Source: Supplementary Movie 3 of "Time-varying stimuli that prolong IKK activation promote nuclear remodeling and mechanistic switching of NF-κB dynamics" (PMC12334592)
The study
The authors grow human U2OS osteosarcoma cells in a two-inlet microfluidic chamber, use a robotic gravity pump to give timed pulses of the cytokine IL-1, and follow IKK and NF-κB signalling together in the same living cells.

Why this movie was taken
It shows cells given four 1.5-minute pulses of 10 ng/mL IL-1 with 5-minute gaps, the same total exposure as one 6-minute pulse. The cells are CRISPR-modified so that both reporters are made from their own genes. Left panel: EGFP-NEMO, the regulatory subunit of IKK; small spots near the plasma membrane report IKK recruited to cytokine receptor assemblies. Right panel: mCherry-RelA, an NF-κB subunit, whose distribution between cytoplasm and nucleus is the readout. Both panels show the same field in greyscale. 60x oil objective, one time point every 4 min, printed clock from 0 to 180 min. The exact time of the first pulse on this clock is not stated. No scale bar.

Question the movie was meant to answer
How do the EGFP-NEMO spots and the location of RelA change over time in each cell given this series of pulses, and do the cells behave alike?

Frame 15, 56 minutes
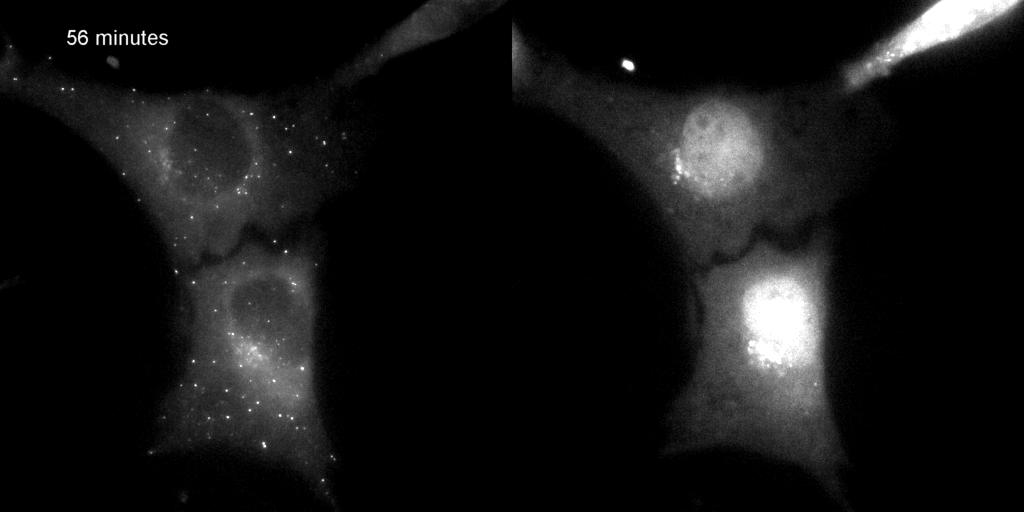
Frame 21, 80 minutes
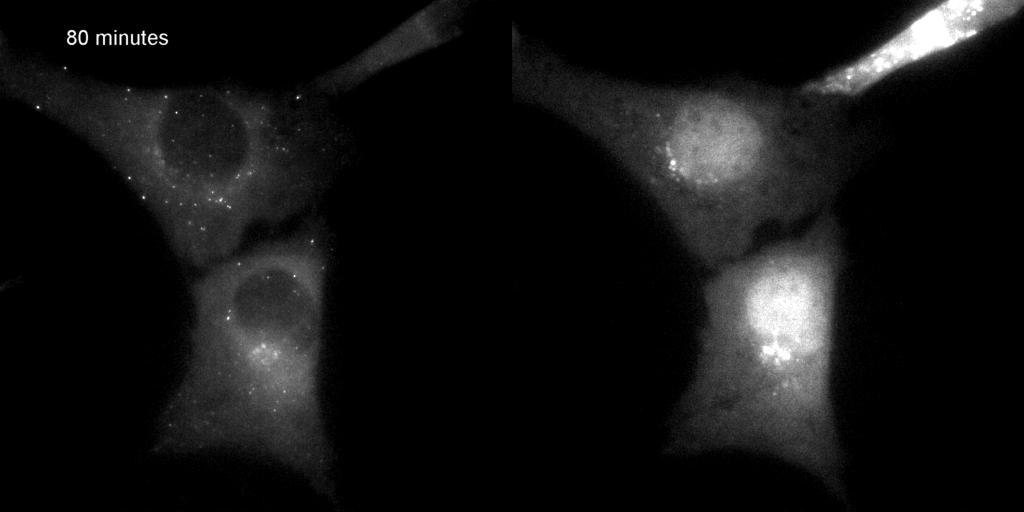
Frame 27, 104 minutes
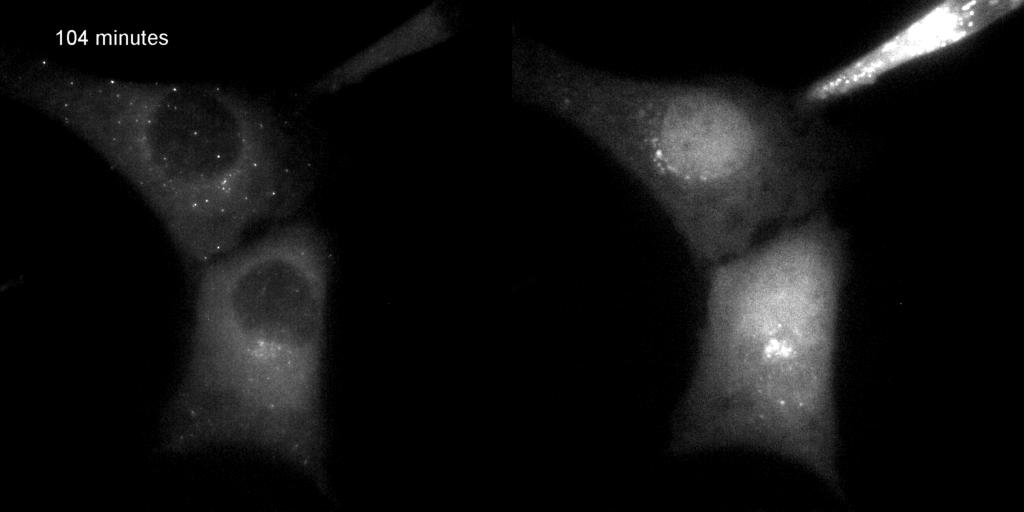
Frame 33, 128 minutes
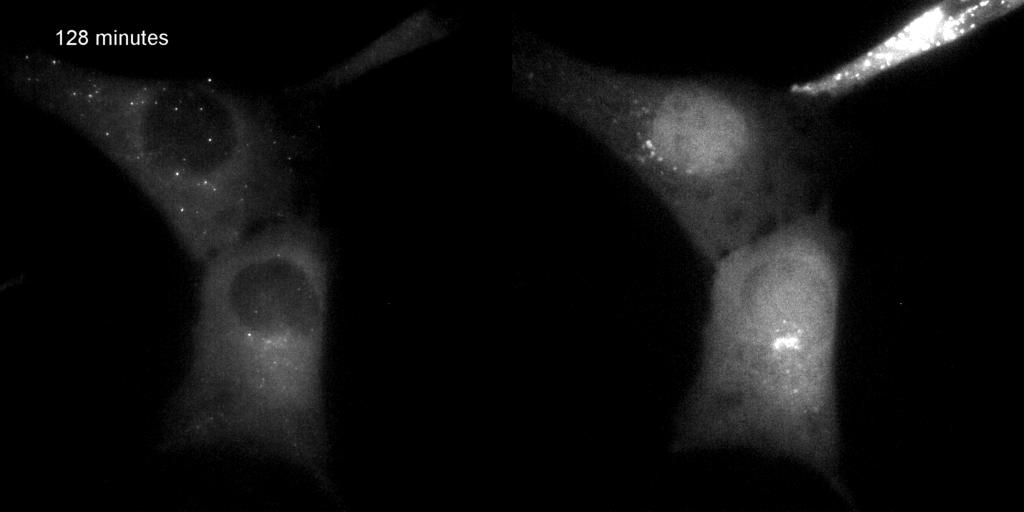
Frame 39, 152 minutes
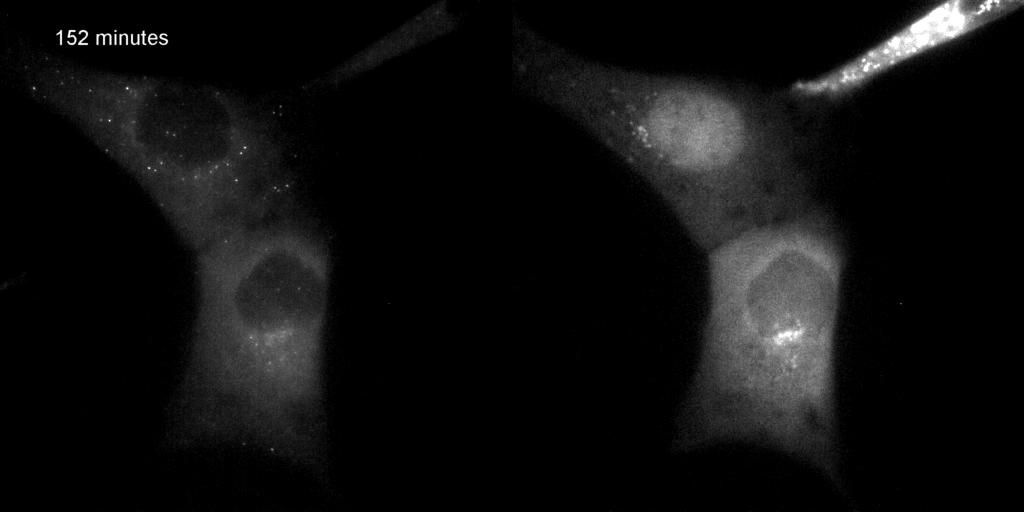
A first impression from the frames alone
Residual EGFP-NEMO spots gather around the nucleus, where some puncta also appear in the RelA channel. Seen: at 12-28 minutes the spots are spread over the whole upper cell, including its edges. From about 56 minutes many of the survivors lie along the nuclear rim, clearest at 72-104 minutes. In the RelA panel small puncta also lie along the lower nuclear rim at about 60-104 minutes. Known: ligand-bound IL-1 receptors can be internalised, and lysosomal material can give signal in both channels. Inference: the residual spots could be internalised signalling assemblies, or partly lysosomal puncta. The second reading would weaken the proposed link between residual IKK recruitment and prolonged nuclear RelA, so it needs settling first.

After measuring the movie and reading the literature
Late NEMO spots are mostly not red puncta
In one cell, about 95% of the late NEMO spot detections do not overlap the red puncta, and those that remain lie near the nucleus more often than at the peak of the response because the outer spots disappear faster, not because spots are seen to gather there.

What cannot be answered comes first. Whether the late spots are inside the cell, on endosomes, or on membrane above the nucleus is untested: the movie is flat and has no marker. Four-minute sampling gives little power to follow spots. Everything below concerns one cell unless stated.

The first reader asked whether the lingering NEMO spots might be lysosomal puncta, which would weaken the link to prolonged nuclear RelA. In this cell most are not red puncta. From 56 to 180 minutes, 80 of 1475 spot detections (5.4%) lie on a RelA punctum, against 24 expected by chance, so a small overlapping minority is real. The test can find overlap: before the response it is 37 of 106. Right and lower rim spots average RelA contrast 0.45 +/- 0.39, against 37.9 at red puncta. The red cluster was there at time zero. Green-only granules are not excluded. This should not be generalised: overlap is at chance in Movie 1 (14 of 1430) but 102 of 289 late in Movie 2.

The spatial shift is measurable but modest. Rim share relative to area goes from 1.15 at the peak to 1.90 at 72-104 minutes, and survives fixed and brightness-scaled thresholds. It is strongest away from the red cluster. But spots are not seen to gather: the rim count falls threefold, outer spots simply fall faster, and matched spots show no overall inward drift.

Much counts against a special meaning. Before the response, the few RelA-free spots already have a ratio of 1.61 (12 of 33). Dim spots at the peak have 1.50. Against a thickness proxy the late share is unremarkable. The lower cell shows no trend. Movies 1 and 2 drift in the same direction, weakly, with hand-drawn nuclei, so nothing is specific to pulse trains. The late excess over baseline is about 20-29 against 11 spots at a fixed threshold, and 43 after brightness scaling.

The best reading is unequal loss: peripheral assemblies vanish sooner, leaving surviving assemblies and baseline spots with the usual central bias. Internalisation may contribute, about 30%, as inference.

The paper reports prolonged spots in this cell and plots number and timing; none of Figs 1-8, S1 or S4 plots position. The nearest opened study, PMC9402427, describes NEMO condensates in U2OS cells after IL-1, without late location in the passages read. What is left as new is a control count and a one-cell trend. The authors' z-stacks, with labelled IL-1 and endosome markers, would decide it.

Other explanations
1. Lysosomal/autofluorescent puncta. For: 37 of 106 dual at 0-8 min; late dual excess 80 against 24 by chance; red puncta carry weak green; 102 of 289 late detections dual in Movie 2. Against, in this cell: 1395 of 1475 late detections unmatched; RelA contrast near zero on the right/lower rim. 5% as the main source here; real minority; green-only granules untested. 
2. Internalised assemblies moving inwards. For: rising share, two other movies in the same direction. Against: rim number falls, no overall inward displacement, no trend in the lower cell. Tracking weak (0.39 of rim spots match, null 0.15). About 30% as contributor. 
3. Projection over thick cytoplasm. For: late share equals thickness proxy; spots remain over the nucleus. Against: peak share was below the proxy. 40% as contributor. 
4. Brightness selection. For: dim peak spots 1.50, bright 0.36. Against: late bright and dim subsets both about 2.0. 40% as contributor. 
5. Baseline spots unmasked. For: baseline ratio 1.61, baseline 11 per frame against 20 at fixed threshold late on. Against: 43 per frame after brightness scaling, but that scaling also admits noise. 45% as contributor. 
6. Retraction of the right lamella. For: cell area falls to about 34,400 px. Against: ratio is area-normalised and about 2 by 72-80 min, before most loss. 15%. 
Not mutually exclusive.

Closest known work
Nearest opened, by keyword: PMC9402427. Same: NEMO puncta in U2OS knock-in cells after IL-1/TNF. Differs: condensate mechanism; no late location in passages seen. 
PMC12334592, source: same cell, persistent spot number; no location or overlap. 
PMC9889916, opened by keyword: IL-1beta NEMO assemblies; no late location in passages seen. 
PMC4187570, opened by keyword: perinuclear IKK/clathrin FRET in A549; different assay, no IL-1 spot time course. 
PMC3931630 and PMC3271075: search results only. 
Tarantino et al. 2014: could not be opened; peripheral NEMO structures recalled, a lead only. 
Left as new: the overlap count and the area-normalised rim share over time, in one cell; no new mechanism.

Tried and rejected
Red-puncta bleed as main source in this cell: rejected by count, shift null and stacks, but not for Movie 2. Inward motion: not found, low power. Threshold/bleaching as sole cause of the rim rise: rejected by fixed and scaled thresholds. Thickness null: late excess disappears, so not rejected. Baseline null: ratio 1.61 before the response, not rejected. Lower cell as replicate: no trend. Early automatic nuclear masks were poor and were replaced by hand ellipses; lower-cell and other-movie nuclei are also hand drawn. Spearman rho 0.75 is given no p value because frames are correlated. My first report's 'almost none', its '0-6%' range and '2-3 times baseline' were too strong and are replaced by the counts above.

